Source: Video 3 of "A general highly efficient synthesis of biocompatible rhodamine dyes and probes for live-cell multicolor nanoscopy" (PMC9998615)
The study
The authors synthesise a set of rhodamine dyes (4-carboxyrhodamines) of different colours, couple them to small molecules that bind particular cell structures, and test the resulting probes in living cells and tissues.

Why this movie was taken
It is one of several four-colour time-lapse tests of probe combinations. Living human fibroblasts carry four probes at once: 4-700SiR-TPP (100 nM, mitochondria), 4-642CP-PepA (30 nM, lysosomes), 4-CFL-Hoechst (1000 nM, DNA in the nucleus) and 4-505R-CTX (1000 nM, microtubules). No other treatment is described. Five panels, left to right: merge, then mitochondria, lysosomes, nucleus and microtubules, each alone in grey. In the merge, matched by eye to the single channels, mitochondria appear red-orange, lysosomes cyan-blue, the nucleus dark blue and microtubules grey. Imaged on an Abberior Facility Line microscope, two channels at a time (2 + 2), 3 s per frame; 200 frames, printed clock (min:s) 00:00 to 09:57. Scale bar 10 µm.

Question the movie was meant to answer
Can four structures be followed together in a living cell with these probes, and how do each structure and its signal behave over about 10 min?

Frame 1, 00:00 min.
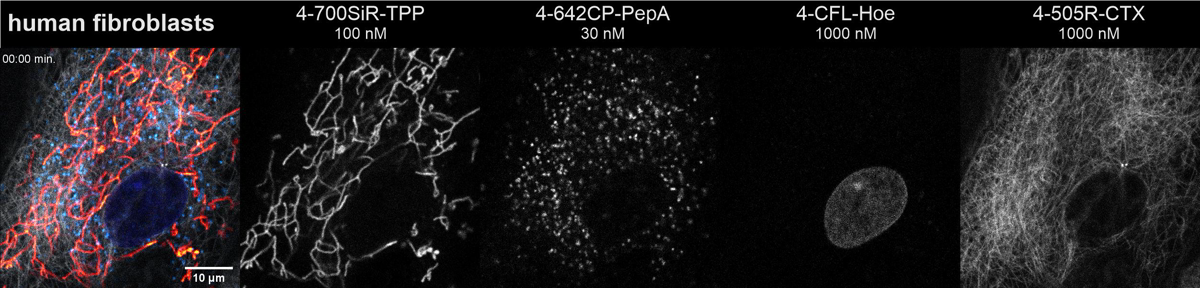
This is a living fibroblast in interphase, with its transport system and the cargo that system positions. Microtubules are the tracks along which kinesins and dynein move mitochondria and lysosomes. Mitochondria make ATP and continually fuse and divide, while lysosomes digest material delivered by endocytosis and autophagy. Each probe relies on a different property: the TPP cation accumulates in mitochondria according to their negative membrane potential, pepstatin A binds lysosomal cathepsin D, Hoechst sits in the DNA minor groove, and CTX (cabazitaxel) binds β-tubulin in the polymer. The movie tests whether all four can be followed for 10 min without disturbing the cell; a taxane can stabilise microtubules, so its label is not necessarily neutral.

At the start the cell looks healthy. Its mitochondria form long, branched tubules that retain TPP, so they are polarised, with only a few rounded or clumped pieces, notably beside the nucleus. Hundreds of separate lysosomes are scattered among them, thinning toward the cell edge. The smooth oval nucleus, with one denser DNA focus, excludes the dense microtubule mesh, which is not bundled as heavy taxane stabilisation would make it. Two bright tubulin dots at the nuclear rim are probably the centrioles of the centrosome. Motion cannot be judged yet.

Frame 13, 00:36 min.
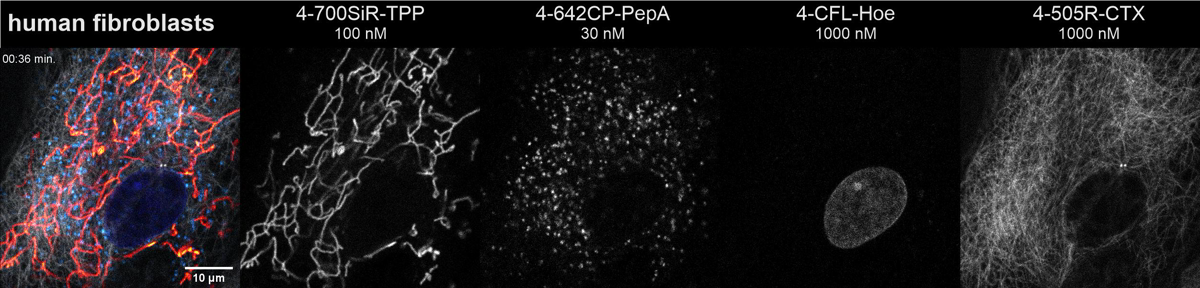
Over these 36 s the cell remodels its organelles locally within a stable overall layout. Most mitochondrial branches keep their place and only bend or shift slightly, as expected of tubules tethered to the cytoskeleton and ER. Two ends change partners. Beside the nucleus, a tubule that is bent back on itself at 00:00 comes apart at the bend by about 00:18, and its freed arm straightens and reaches into the sparse zone near the centrosome. On the opposite side of the centrosome, the short side tip of a branch point grows out and meets the neighbouring mitochondrial cluster at 00:21–00:24, and the bridge is still there at 00:36. Motors on microtubules probably drew both tips; the first looks like a fission and the second like a fusion, but neither is proven without following the contents. A faint tubule already arches across the sparse zone.

Lysosomes are the more mobile cargo. Most only jiggle, moving less than half a micrometre in half a minute, while about one in ten moves more than a micrometre, so long motor-driven runs are the exception.

The nucleus and the presumed centriole pair stay put, and the microtubule mesh remains unbundled. TPP stays in the mitochondria, so there is no sign of early depolarisation.

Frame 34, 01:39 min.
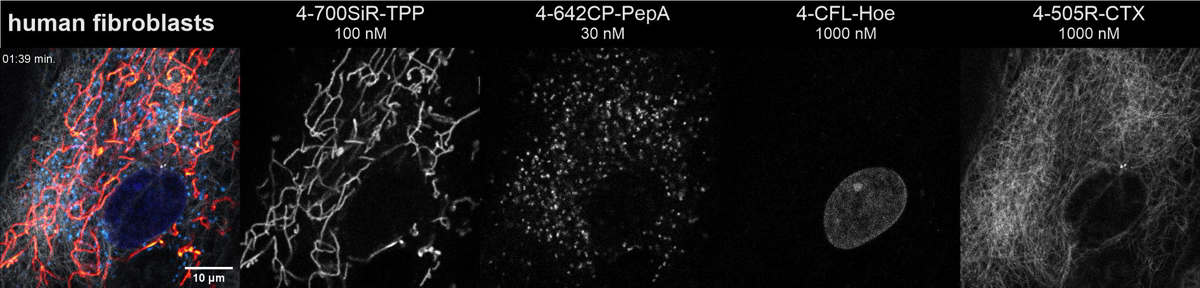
The cell is probing for new mitochondrial links with thin, fast tubules. Toward the cell margin, a faint mitochondrion sends out side tips that touch a neighbour and withdraw (about 00:48 and 01:06). At 01:12 another starts and lengthens by nearly 4 µm in about 12 s, a motor-like 0.3 µm/s. It reaches the main network at 01:24, lets go around 01:36 and is back in contact at 01:39. In other cells such tubules are pulled along microtubules by the kinesin KIF5B and their fusion helps build the network [PMC7478960]; the motor is not seen here.

Beyond the sparse zone near the centrosome, a short mitochondrial rod becomes distinct from the upright rod it had met, by about 01:06. The freed arm beside the nucleus still reaches into the sparse zone, and the faint arc still crosses it.

Lysosomes keep shifting, but a loose group remains in the cytoplasm beyond the centrosome. Probably arrivals and departures roughly balance there, as opposing dynein and kinesin runs would allow.

The two presumed centrioles stay about 0.8 µm apart but tilt by some 20°, from pivoting or a small focus change. Fine microtubules converge on them, supporting the centrosome reading. TPP retention and the unbundled mesh give no sign of probe toxicity.

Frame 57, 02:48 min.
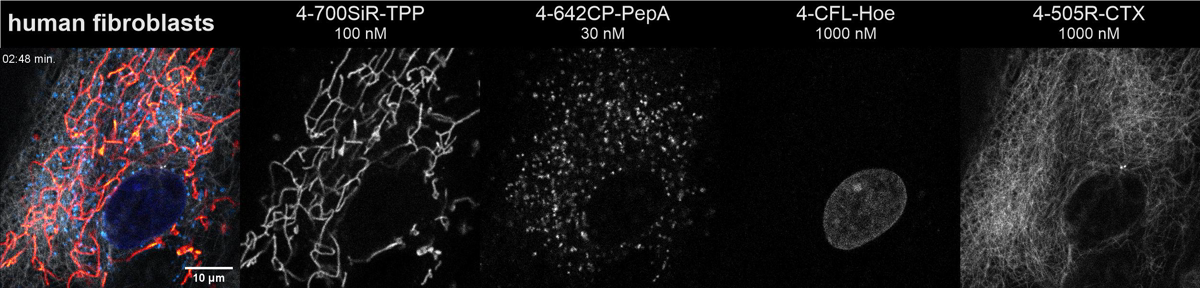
The cell remakes one mitochondrial junction and gives up another. Beside the nucleus, the freed arm swings back to meet its former partner at about 02:00, restoring the sharp bend seen at the start, and the bend lasts to 02:48 apart from a brief gap near 02:30. Parting and rejoining at the same place suggests the pieces stayed tethered close together; they may have fused again, but touching membranes would look the same. On the opposite side of the centrosome, a straight tubule running down to a piece beside the nucleus comes off its far end by about 02:03 and shortens to a stub by 02:21. The quick recoil suggests it had been held under tension.

Of the two bright rods farther from the nucleus, the upright one barely moves, while the lying one turns its end up from about 02:06, so it is anchored in place yet flexible.

Lysosomes still shift about within the loose group beyond the centrosome, whose overall density hardly changes.

The presumed centrioles come nearly level by about 02:15 and then tilt slightly again, so this is a small wobble or focus change rather than a lasting swing. Mitochondria retain TPP, and CTX still marks an unbundled mesh, so neither depolarisation nor gross microtubule rearrangement is evident.

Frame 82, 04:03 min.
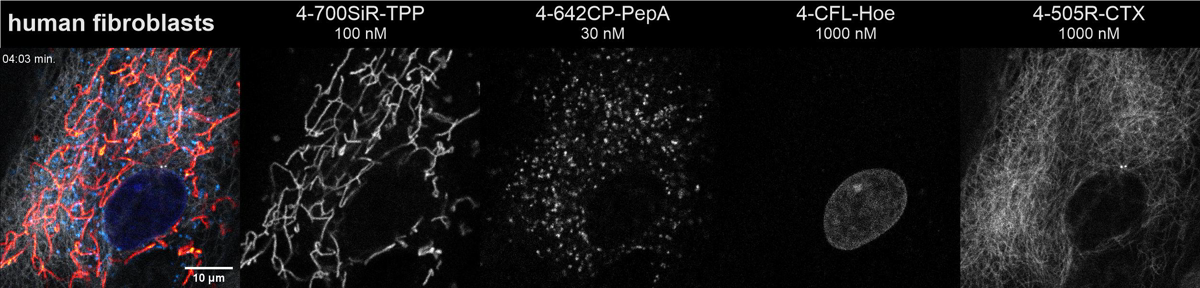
The cell keeps rewiring small parts of its mitochondrial network while its overall polarity and layout hold. Beyond the centrosome, a tubule descending from the network gains length from about 03:24, and by 03:51–04:00 it meets the upright tubule below it across what had been a gap. Motors probably brought these ends together, but contact, overlap or a focus change would look the same as fusion. On the side of the nucleus near the centrosome, the opposite happens: one stem of a forked mitochondrion parts from the neighbouring cluster between about 03:33 and 03:39, leaving a stub on the cluster, and the fork closes smoothly over the site. Division is likely, though pulling apart of two touching ends is possible.

The L-shaped rod keeps its turned-up end. Its upright neighbour dims by about 15% while the network as a whole dims only slightly, which could be slight defocus rather than depolarisation. The faint arc still crosses the sparse zone beside the centrosome.

Lysosomes keep shifting, and the group beyond the centrosome is slightly thinner by 04:00. The presumed centrioles, the nucleus and the unbundled microtubule mesh remain steady.

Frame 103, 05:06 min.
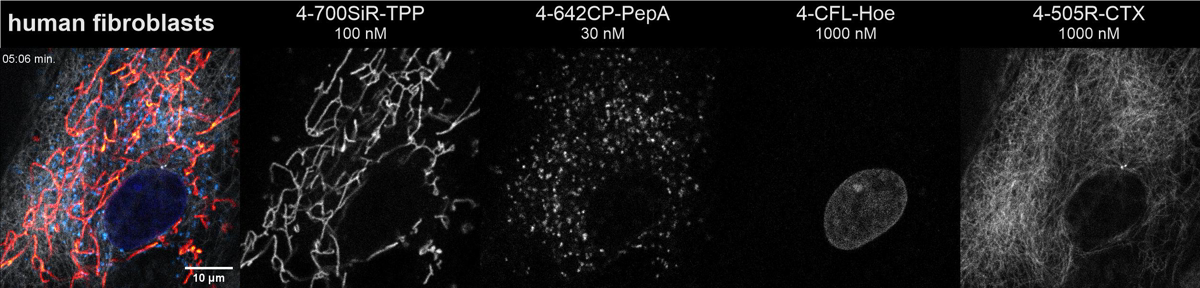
The cell is making new mitochondrial contacts and tidying away a branch. A bright, rounded piece stretches from about 04:45, and by about 04:54 its narrowed end meets the corner of the L-shaped rod and stays there to 05:06. It was probably drawn out by a motor or a membrane contact; whether it has fused cannot be told from contact alone. Its change from round to elongated argues against a fixed, swollen remnant. Beside the nucleus, a thin tip that has been reaching toward a neighbouring rod touches it at about 04:48 and stays in contact.

Meanwhile the forked mitochondrion near the centrosome draws in its remaining arm between about 04:09 and 04:39, leaving a single smooth tubule. Steady shortening points to retraction rather than division.

The faint arc beside the centrosome, present from the start, becomes brighter and sharper near its nuclear end from about 04:30, either because mitochondrial material moves in or because it comes into focus.

Lysosomes keep shifting. The presumed centrioles tilt by about 20° without drawing closer, which could be wobble or defocus. TPP retention and the unbundled CTX mesh still give no sign of depolarisation or gross microtubule disruption halfway through.

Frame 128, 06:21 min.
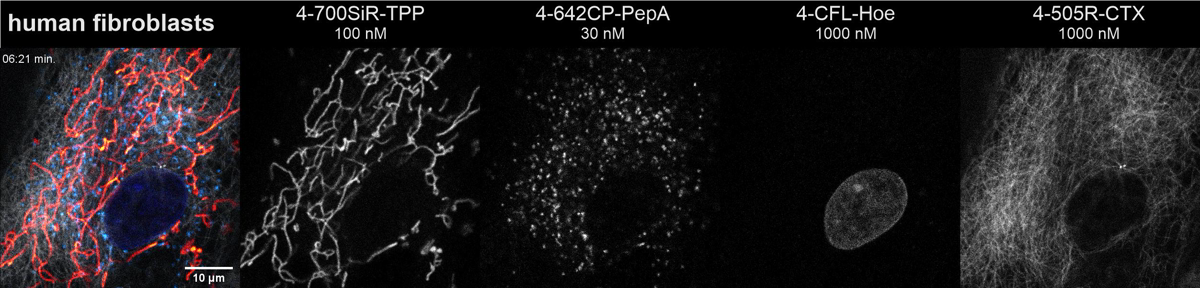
The cell keeps reshaping mitochondria locally, and some contacts last while others break. The stretched piece stays on the L-shaped rod, and from about 05:54 the two draw into a compact, branched body that persists to 06:21; fusion is plausible, though only content mixing would prove it. Beside the nucleus, the earlier tip-to-rod contact holds, and at about 05:48 the rod's other end also meets its neighbour, closing a small ring that lasts. Beyond the centrosome, by contrast, the two lined-up tubules part at about 05:12 after little more than a minute together.

The bright nuclear end of the arc beside the centrosome comes away from the bend by about 05:18 and by 06:00 stands out as a short rod, while the fainter rest of the arc remains. Toward the cell margin, a tubule tip curls up from about 05:30 into a tight hook by 06:12, probably pulled at its end while the rest stayed tethered. The upright rod near the L-shaped one dims by about a tenth while the network retains TPP, which argues against general depolarisation.

One lysosome runs about 3 µm from 05:36 to 05:51, around 0.2 µm/s, as motor transport would allow, while most of its neighbours stay put. The centriole tilt eases but does not vanish. The CTX-labelled mesh remains unbundled.

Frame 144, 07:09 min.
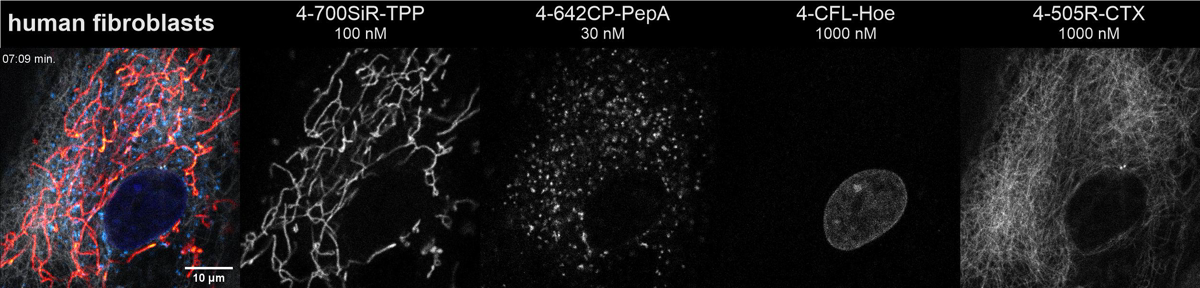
The mitochondria mostly hold the arrangement they have reached, with small movements that show how easily a change of position can look like loss or growth. Beside the centrosome, the short rod that came off the arc turns to lie along the faint tubule by about 06:48–06:54, so the arc looks whole and brighter again. The faint tubule itself spans the gap throughout, so this is alignment of two mitochondria rather than rapid regrowth; whether they rejoin cannot be told. The upright rod next to the L-shaped one also brightens slightly by about 06:48, which argues against lasting loss of its membrane potential and for a small shift in depth.

The L-shaped rod keeps its side arm and the stretched piece stays joined to it. The small ring beside the nucleus persists, so that set of contacts is stable over more than a minute. Toward the cell margin, the hooked tip opens by about 07:00, probably as tension on it eased.

The lysosome group beyond the centrosome is slightly thinner around 06:48, though the number of separate lysosomes in it hardly changes. The presumed centrioles and the unbundled CTX-labelled mesh remain steady.

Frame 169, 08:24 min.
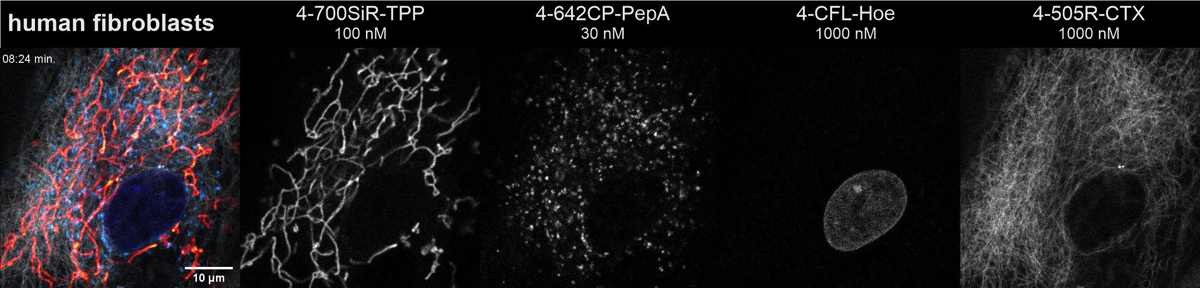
The mitochondria now turn several end contacts into longer continuous shapes. From about 07:30 to 07:42 the L-shaped rod straightens: its side arm shortens toward the corner while its upper limb lengthens, leaving one long rod with the stretched piece as its lower end. No separated arm is seen, so the arm was probably drawn round the corner rather than cut off, although a move out of focus remains possible. The lengthened tip meets a tubule of the network above at about 07:48–07:51 and stays joined. Beside this junction, thin tubules outline a small loop, nearly complete by 08:15.

Beyond the centrosome, the upright tubule again touches the tubule above it from about 07:33, with a gap at 08:00–08:21. At 08:24 the lower end of the upper segment is continuous with the upright tubule, while its upper end has parted from the network. A segment about 4 µm long has thus apparently changed partners within 3 s, as fusion at one end and fission at the other would do; sliding of one tubule past another could look similar.

The faint arc persists; at 08:24 the short rod lying on it swings out sideways.

Lysosomes gather a little more densely beyond the centrosome by 08:24. TPP retention and the unbundled CTX-labelled mesh still show no depolarisation or gross microtubule disruption.

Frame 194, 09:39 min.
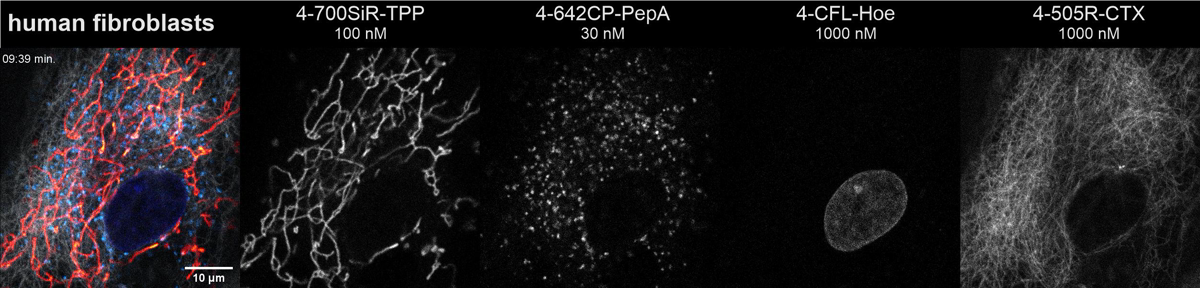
The mitochondria keep some of their new links while other contacts come and go. Beyond the centrosome, the upright tubule keeps the segment it gained, and the long rod stays joined to the network above, with the small loop beside that junction still closed. Beside the centrosome, the short rod that had lain along the arc moves clear of it by about 08:48 and remains apart, while the thin arc runs on unbroken. The two were therefore neighbours rather than one continuous mitochondrion, at least by then.

Toward the side away from the long rod, two short pieces show a different behaviour: they touch end to end at about 08:48, part, touch again at 09:24, part, and meet once more at 09:36–09:39. Contacts this brief are more like repeated collisions than lasting fusion, though transient fusion followed by fission is known in other cells [PMC3359327]. An arched tubule beyond the centrosome, already present earlier, curls its free tip inward from about 09:12.

Lysosomes still shift within the loose group beyond the centrosome. Near the end of the recording, TPP remains in the mitochondria, the CTX-labelled mesh is unbundled, and the nucleus keeps its shape and DNA focus. The four probes have caused no visible disruption over this short period, although subtle damping of microtubule dynamics by the taxane cannot be excluded.

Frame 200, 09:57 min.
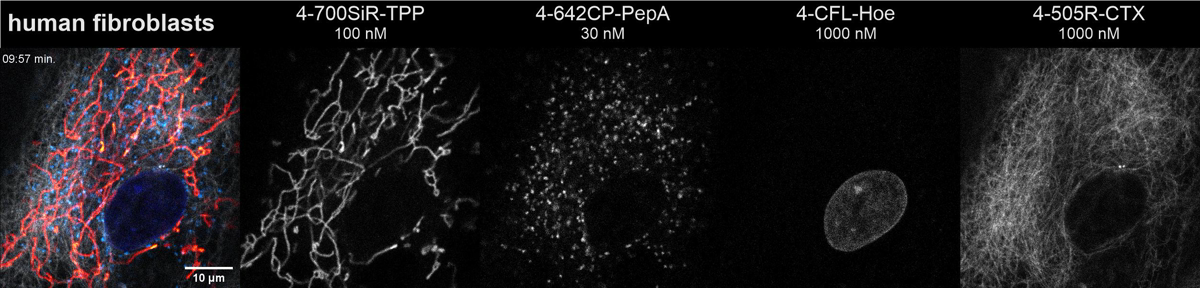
In the last 18 s the cell makes two small changes. The two short mitochondrial pieces that were in contact at 09:39 are apart by 09:42 and stay apart, so that meeting was brief. On the long rod, a thin arm comes out at the neck between its bright lower part and its thinner upper part at about 09:54, and by 09:57 it has curled into a small hook. The rod's lower end stays where it is, so this is a local pull on its side, probably by a motor or membrane contact, and not a bending of the free end. The movie ends before showing whether it lasts. The arched tubule and the thin arc beside the centrosome remain, and lysosomes still shift within their loose group.

Over nearly 10 min, the four probes let mitochondria, lysosomes, nucleus and microtubules be followed together. Mitochondria flex, meet and part within a lasting network, lysosomes move more freely, and the nucleus and presumed centrioles stay in place. The microtubule mesh stays unbundled but is not frozen: its fine pattern drifts over minutes about as much as the mitochondrial one does, part of which may be focus. Retained TPP argues against general depolarisation. With no unlabelled control, subtle effects, including taxane damping of microtubule dynamics, remain untested, and none of the apparent fusions is proven.

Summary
This interphase fibroblast uses its microtubule array as tracks and anchorage for organelles. Mitochondria form a branched, polarised network that retains TPP, while lysosomes marked by PepA move among its branches as separate cargo. From 00:00 to 09:57 the network kept its overall layout but changed its links. Near the centrosome a side tip bridged to a neighbour at 00:21–00:24 and stayed joined. A bend beside the nucleus parted by 00:18 and re-formed at 02:00. Toward the margin a thin tubule grew nearly 4 µm in 12 s and was linked to the network from 01:39 onward. A fork near the centrosome lost its link to a cluster (03:33–03:39) and drew in its last arm by 04:39. A small ring beside the nucleus closed between 04:48 and 05:48. A stretched piece met an L-shaped rod by 04:54; that rod straightened at 07:30–07:42, then joined the network above by 07:51. A faint arc beside the centrosome lasted throughout; its changes came largely from a short rod that came off its end (05:18–06:00), lay along it (06:54) and left (08:48). Lysosomes mostly jiggled, with occasional runs. The nucleus and presumed centrioles stayed in place, and the CTX-labelled mesh stayed unbundled.

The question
The movie answers this partly. It clearly shows that four structures can be followed together: all four remain recognisable for all 200 frames, and mitochondrial and lysosomal signals show no spatial correlation, so leakage between them is negligible. Mean displayed signal falls by about 10% for TPP and PepA, 8% for CTX (mostly in the first minute) and 5% for Hoechst, a modest loss that mixes bleaching with focus. Drift is about 0.6 µm and common to the channels. Mitochondria bend, meet and part; nuclear area stays near 240 µm². Most lysosomes move less than half a micrometre in half a minute and about one in ten more than a micrometre; one ran about 3 µm in 15 s (05:36–05:51). The microtubule pattern slowly changes, but growth of single microtubules is not resolved. No probe visibly leaves its structure, and retained TPP argues against general depolarisation. No unlabelled control shows whether the probes are neutral: related 4-carboxyrhodamine taxane probes stabilise microtubules in vitro, and most were more cytotoxic than their isomers over 24 h [PMC7983176]. This is one cell, and specificity was not tested independently.

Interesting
First, mitochondrial contacts fall into brief and lasting kinds. Two short pieces touch and part three times (08:48–09:42), while the bridge at 00:24 lasts over nine minutes. At 08:24 a 4 µm segment appears to leave the upper network and join the tubule below within 3 s, which suggests that the lower ends had truly joined. I am confident of the shape change and moderately sure of fusion with fission. Photoactivated matrix GFP would test content mixing, and fast z-stacks would exclude sliding or overlap.

Second, lysosomes keep a dense group beyond the centrosome, with a second dense area along the far side of the nucleus, although individual members shift. The group is slightly thinner near 04:00 and 06:48 and densest near 08:24. A mostly immobile perinuclear pool with a mobile minority is known in other cells [PMC8938454] and would fit; balanced dynein and kinesin transport could also maintain it. I am moderately sure of the group, less of the cause. Inhibiting dynein or depolymerising microtubules would separate these ideas.

Third, the microtubule mesh keeps rearranging under 1000 nM of a taxane probe: its fine pattern correlates only about 0.56 with itself after 7.5 min, compared with 0.42 in the companion fibroblast recording with 30 nM of another CTX probe. This rules out a completely frozen image but not damping, because the mitochondrial pattern differs between those recordings by a similar amount and focus contributes. My confidence is low. A plus-end marker such as EB3, imaged over a series of probe doses, would measure growth directly.

